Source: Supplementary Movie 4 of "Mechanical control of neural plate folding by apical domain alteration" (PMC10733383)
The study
The authors look at the outer (apical) surfaces of superficial cells in Xenopus laevis embryos, using fixed neural plates, computer models of epithelia, and live imaging of gastrula ectoderm in which the contractile machinery has been manipulated by RNA injection.

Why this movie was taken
It is the uniform ("sheet") expression case, to be compared with embryos in which only scattered cells carry the same RNAs. RNA for Flag-Lmo7 (100 pg; Lmo7 is a myosin II-interacting protein) and for 3xGFP-ZO1 (100 pg) was injected into the four animal blastomeres of 4-cell embryos. The greyscale signal is GFP-ZO1, used to outline the cells; Flag-Lmo7 itself is not visible. Single panel, animal view of the ectoderm, filmed from stage 11 on a confocal microscope, one frame every 6 min for 1 h 42 min (18 frames). The printed clock is hours:minutes. No scale bar is shown in the frames.

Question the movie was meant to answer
What happens, if anything, to the apical area and shape of individual cells over time when the whole sheet expresses Lmo7?

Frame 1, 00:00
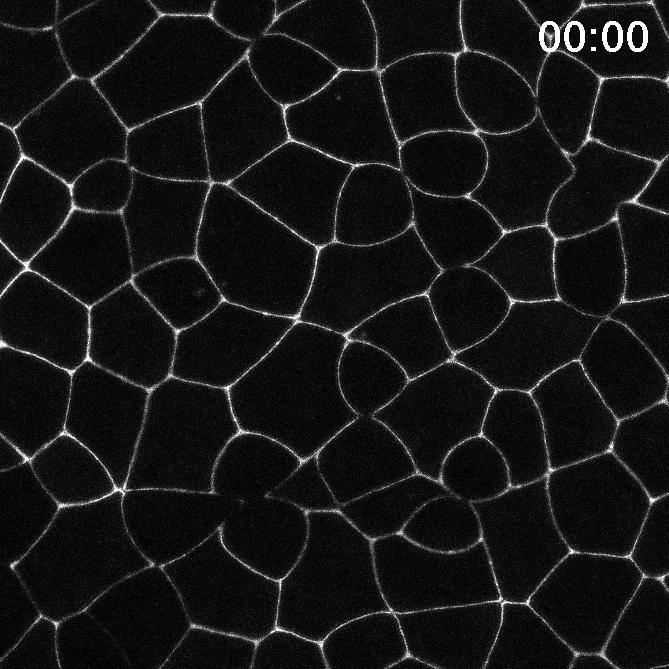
This is the superficial ectoderm of a stage 11 gastrula, a one-cell-thick epithelium covering the animal side of the embryo. Its cells are sealed together near the apical surface by tight junctions, where the scaffold protein ZO-1 links membrane proteins to cortical actin, so GFP-ZO1 traces each cell's apical perimeter. Actomyosin at these junctions and across the apical cortex pulls inward, and neighbours pull back through shared junctions, so apical area reflects a balance of forces. In other work Lmo7 induces apical constriction in Xenopus ectoderm (cited in PMC12448316) and recruits myosin II. Here the whole sheet should carry it, which asks what happens when a contracting cell's neighbours are contracting too: a stalemate, or winners and losers.

At the start the sheet is continuous, with mostly polygonal cells, many straight borders and no cluster of strongly constricted cells. Apical areas already vary severalfold, and some smaller cells have rounded outlines bulging into larger neighbours, suggesting unequal tension or pressure. Some of this comes from cell division. Two cells are in cytokinesis: one near the edge of the field is indented on opposite sides, and a larger one among the fainter cells toward the lower left is drawn in from both sides, its two halves still open to each other. Several rounded cells that meet at narrow points may be recent daughters. A single frame cannot show whether any small cell is shrinking.

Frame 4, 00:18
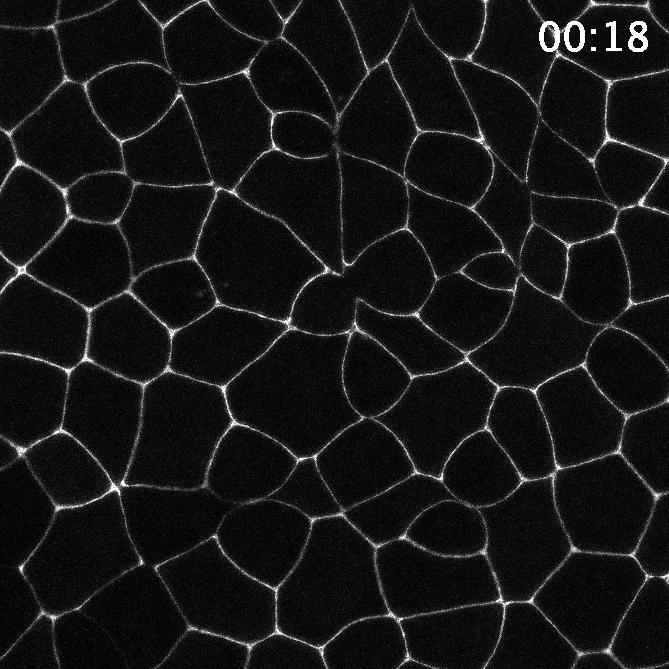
The interval is dominated by cell division, and the abrupt drops in apical area come from a cell splitting in two, not from gradual apical constriction. At least four cells in the upper half complete cytokinesis one after another, and the large central cell is now cleaving, with opposite sides indented toward each other. From a visible furrow to two outlined cells takes about 6 to 12 min. The two divisions under way at 00:00 have finished, both by 00:06.

Each furrow, presumably closed by a contractile actomyosin ring, drags in the neighbours' junctions, which stay attached and are drawn into sharp points. The border between two cells that have not furrowed has lengthened and straightened between two furrows, as if pulled taut, although in Xenopus blastulae tension on cadherin does not rise measurably during cytokinesis (PMC5361196). Some daughters are strikingly unequal apically: one pair on the right consists of a lens-shaped cell and a sister about 1.6 times its area, and another pair differs more than twofold. Division alone therefore creates small cells.

Most cells in the lower half barely change in area, and the small five-sided cell left of centre holds its own, so the sheet shows no general constriction yet. The clustering of divisions probably reflects loosely shared cycle timing among related cells.

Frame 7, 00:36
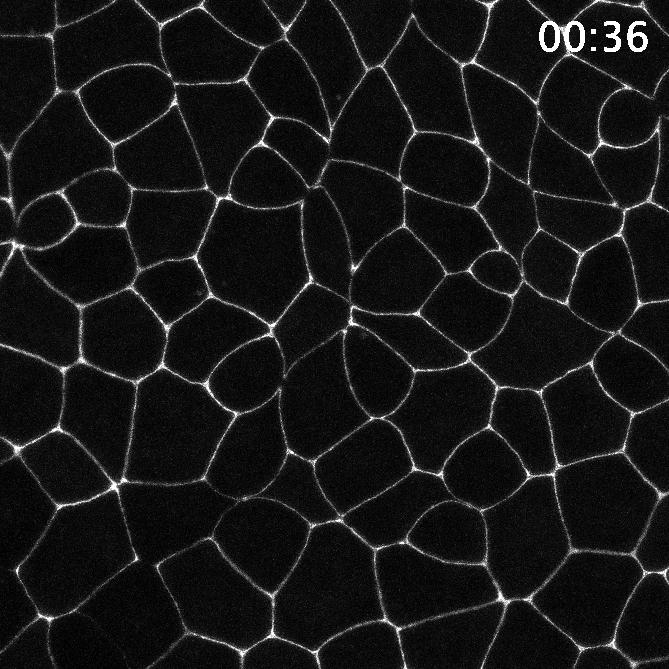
Division still drives most of the change in apical area. By 00:24 the central cell is nearly separated, and the large cells adjoining it above and below have split or are pinched nearly through. Two more cells at opposite margins then furrow; both are still narrowly pinched at 00:36.

The daughters reshape rather than constrict. The pair below the centre touches only across a narrow neck, and the central pair's contact has narrowed almost to a point, with neighbours drawn in on both sides. Those neighbours probably stay attached as the actomyosin ring closes, limiting the new daughter-daughter junction. The lens-shaped cell, a daughter from the division at 00:12 to 00:18, becomes rounder and does not lose area, and another small daughter widens. This is probably post-division relaxation.

A few undivided cells have begun to shrink without a furrow. The five-sided cell left of centre loses about a sixth of its apical area, mostly after 00:30, while a wedge-shaped cell in the right half and the cell directly above the five-sided one each lose about a tenth. This could be early apical constriction, but dividing neighbours are also reshaping the surroundings, and the loss is brief so far. Most other undivided cells keep similar areas, consistent with broadly balanced pulling across the sheet.

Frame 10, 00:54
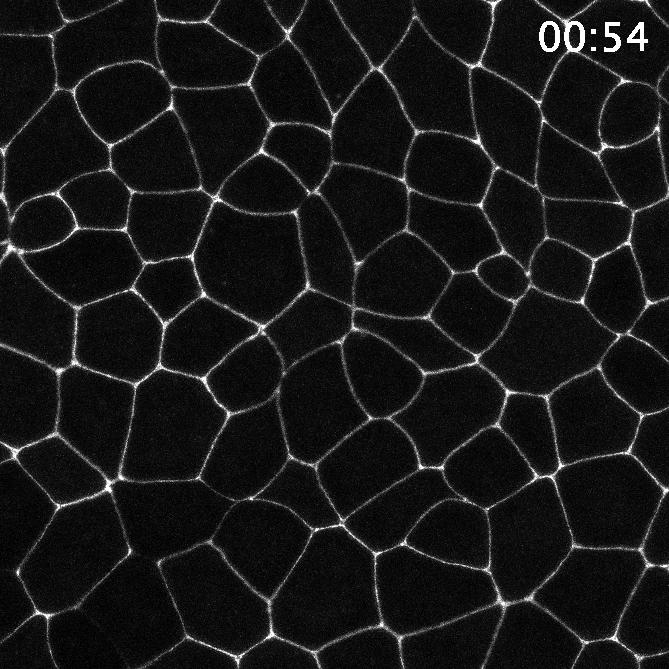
The wave of divisions has subsided and the epithelium is mainly remodelling its junctions. No clear new furrow appears in the interior. Most sister contacts lengthen, including that of the pair above the centre, and several small daughters regain 10 to 20% in apical area, as expected if ring tension fades and the new junctions grow. The pair below the centre hardly changes. The central pair does the reverse: its contact shrinks to a point by 00:42, leaving both daughters and two neighbours at a single four-way vertex. At the upper right margin, the pinched daughter gains a complete border with its sister.

The lens-shaped cell holds its area. The tip of the cell above is still wedged between it and its outer neighbour, which is its sister, so their shared junction stays short. The larger cell beyond that sister narrows, losing about a fifth of its apical area before levelling off by 00:48.

Three undivided cells shrink by about an eighth to a sixth without furrowing: the five-sided cell left of centre, the wedge-shaped cell, and the cell directly above the five-sided one. This continues the losses of the previous interval and so looks like apical constriction rather than a passing fluctuation. Most other cells keep or gain area, and the tracked sheet spreads by about 2% rather than shrinking, possibly through epiboly. Contraction is local, though ZO-1 outlines do not measure force.

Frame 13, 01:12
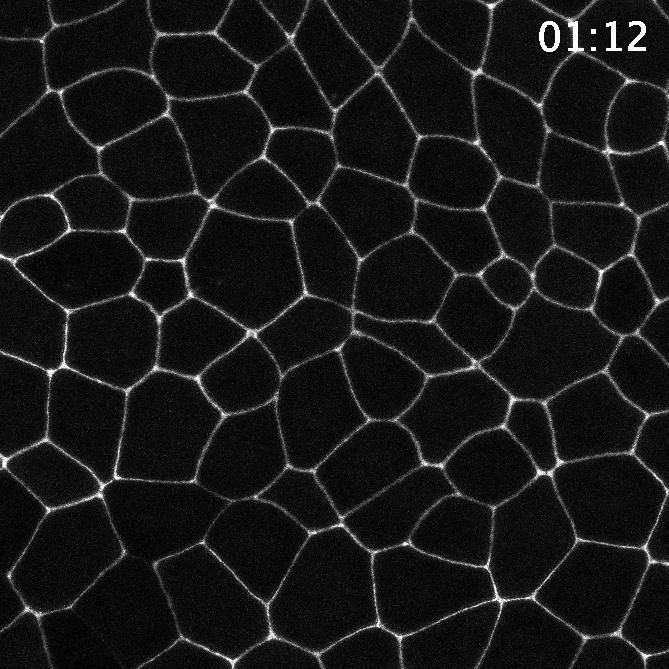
With cytokinesis still quiet, apical constriction continues in the same few cells. The five-sided cell left of centre loses about a quarter of its area and the wedge-shaped cell in the right half about a third. Neither furrows. The cell directly above the five-sided one also loses about a seventh, so two adjoining cells are shrinking together. The five-sided cell keeps its five neighbours and draws in along four sides, while its border with the neighbour on its outer side lengthens slightly. Actomyosin is probably outpulling the surroundings. Most large cells hold their areas, and the sheet still spreads slightly.

This weakens my balanced-pulling reading: uniform injection can still leave winners and losers, perhaps through uneven RNA inheritance or myosin activity. Small size does not decide it. The lens-shaped cell is smaller than either yet gains slightly, and the constricting cells were only moderately below the typical area before they began to shrink. Because the losses have now continued for more than 30 min, spontaneous area fluctuation is less likely.

The cell beyond the lens cell's sister loses about another tenth of its area. The pairs above and below the centre barely widen their contacts, while some sisters elsewhere extend theirs and the central pair remains at a four-way vertex.

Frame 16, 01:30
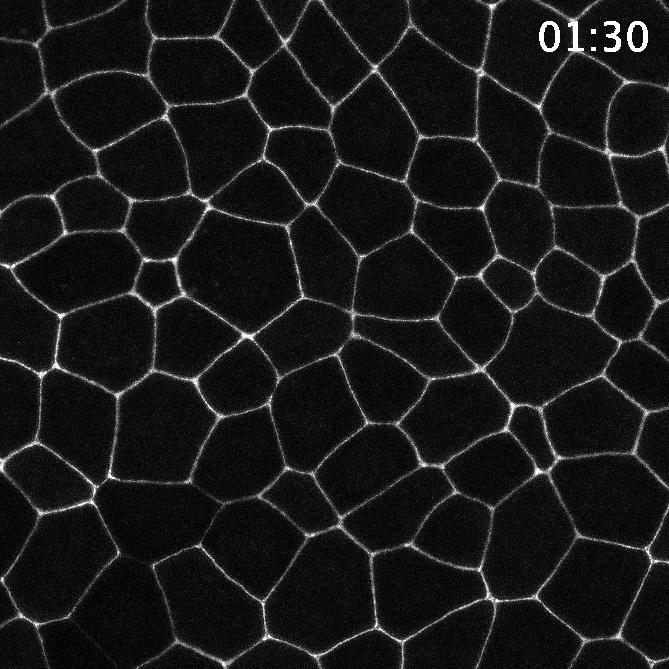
Apical constriction continues in the same cells. The five-sided cell left of centre loses nearly another quarter of its apical area, mostly after 01:18. It keeps its five neighbours, and two borders radiating from its lower side lengthen as its corners move inward. The large cells on its outer and lower sides each gain about 5%, so they are stretching to fill the space, whereas the cell directly above loses nearly another tenth and is itself constricting. The wedge-shaped cell loses about a sixth. None furrows. Actomyosin at their junctions or apical cortex is probably outpulling the surroundings. GFP-ZO1 has grown brighter relative to the rest of the sheet around all three shrinking cells, which fits junctional protein crowding as each perimeter shortens.

Most larger cells keep their areas. The lens-shaped cell gains slightly while its contact with its sister lengthens, and the cell beyond that sister has nearly stopped shrinking.

The lower-left cells carry much fainter GFP-ZO1 than the rest, suggesting that the sheet did not inherit RNA evenly. Uneven Lmo7 could therefore help choose winners, but Flag-Lmo7 is invisible here, and intrinsic myosin differences remain possible.

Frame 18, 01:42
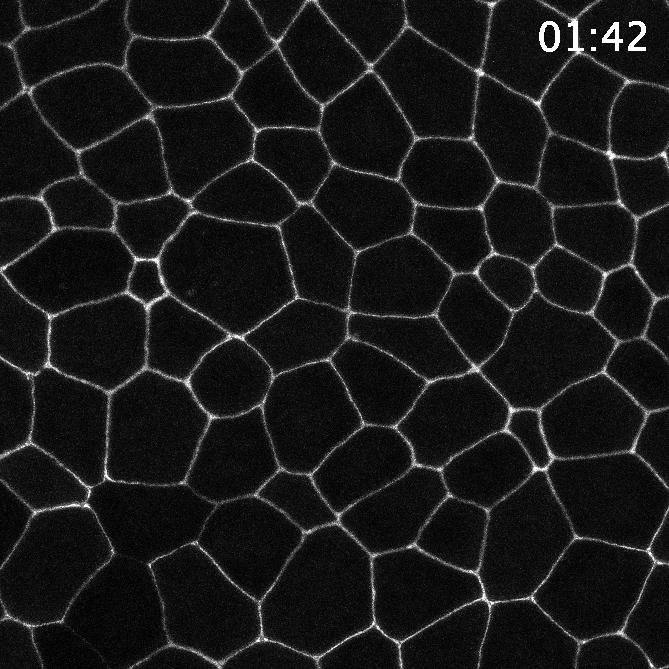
Apical constriction in the five-sided cell continues in an uneven step. It loses nearly 30% of its area, almost all after 01:36, with no furrow and the same five neighbours. In absolute terms this step is no larger than its losses at 00:30 to 00:36 and 01:00 to 01:06, so the cell shrinks in bursts rather than clearly speeding up. The large cells flanking it expand by about 6 to 8%, so one cell's contraction is paid for by passive stretching next door, but not by every neighbour: the cell above loses about another eighth and the lower neighbour beside the large cell about a tenth. GFP-ZO1 around the five-sided cell is now about 1.6 times as bright as the average border, probably crowded as its perimeter shortens; the sheet's overall sharpness is unchanged, so defocus alone is unlikely to explain it.

The wedge-shaped cell loses about a fifth, its long sides shortening and drawing together. The much smaller lens-shaped cell instead gains about a seventh. One daughter of the pair below the centre becomes nearly circular; renewed mitotic rounding is unlikely so soon after its birth, and it may simply be finishing its reshaping.

Overall, the sheet ends with a few cells constricting among many that hold or gain area. Uniform injection therefore does not impose uniform constriction, although the movie cannot assign this to Lmo7.

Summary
The superficial ectoderm is a continuous epithelium whose cells pull on one another through the junctions outlined by GFP-ZO1, so each apical area reflects both the cell's own contraction and its neighbours' resistance. From 00:00 to 00:36, a wave of divisions caused the abrupt area drops. Furrows drew neighbours inward and left short contacts at the division sites. By 00:54 division had subsided, junctions were remodelling and small daughters were regaining area.

Apical constriction overlapped the end of this wave. The five-sided and wedge-shaped cells held their areas until about 00:18 to 00:30, then shrank without a furrow, losing about 70% and 65% of their starting areas by 01:42. The cell directly above the five-sided one lost nearly half. Large flanking cells expanded. The lens-shaped cell, a daughter born at 00:12 to 00:18 and smaller than any of these until the last frames, gained about 40%. Junctional or apical actomyosin probably drives the shrinkage, but it is not labelled. The tracked sheet spread by several per cent and showed no collective apical contraction.

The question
The movie answers partly. Individual cells take different paths: of about 53 cells followed undivided from 00:54 to 01:42, three lost more than 30% of their area and about 20 gained 10% or more. Starting size did not predict which. The overall spread of areas in the sheet barely rises, because growing small daughters offset the few shrinking cells. The frames at 00:36, 00:54, 01:30 and 01:42 show this best. Shapes also change, as many rounded outlines at 00:00 become polygonal by 01:30. The early area changes, up to 00:36, are mainly divisions and should be counted separately.

Expression across the sheet therefore does not make every cell constrict together. In the paper's mosaic movie, isolated expressing cells shrink strongly, some by half or more within about 40 min, which fits the idea that contractile neighbours resist. With another inducer, active Mrtf, mosaic cells likewise change shape more readily beside wild-type than beside expressing neighbours (PMC12448316). The movie cannot show that Lmo7 causes the divergence, because Flag-Lmo7 is invisible and GFP-ZO1 is uneven. A companion GFP-ZO1-only movie is listed, but it was made on a stereo microscope, and the frame intervals of the two uniform-expression companion files do not match their captions, so it is not a secure control. This is one field of one embryo.

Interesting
First, constriction is pulsed. The five-sided cell loses similar absolute areas in separate 6 min steps at 00:30, 01:00 and 01:36, with slower stretches between. This could reflect bursts of actomyosin contraction with a ratchet holding each gain, or uneven yielding by neighbours. GFP-ZO1 brightens steadily around all three shrinking cells, which crowding on a shorter perimeter could explain. I am fairly confident of the uneven steps but not of their cause. Imaging myosin II and tagged Lmo7 every few seconds would test whether enrichment precedes shrinkage.

Second, the central division leaves an apparent four-way junction from 00:42 to 01:42, while most other sister contacts grow. Neighbours may have stayed attached across the furrow, with local tension limiting the new contact. The persistence is clear, although a very short junction may be unresolved. Midbody and vinculin labelling, with laser cuts, would help, alongside controls without injected Lmo7.

Third, curved borders straighten across much of the sheet: strongly bowed borders fall from about a quarter to a tenth of the total. Daughters may equalise pressure after division, or junctional tension may rise. I am confident of the trend, not the cause. Comparing curvature and recoil after ablation, with and without Lmo7 or myosin inhibition, could separate these.

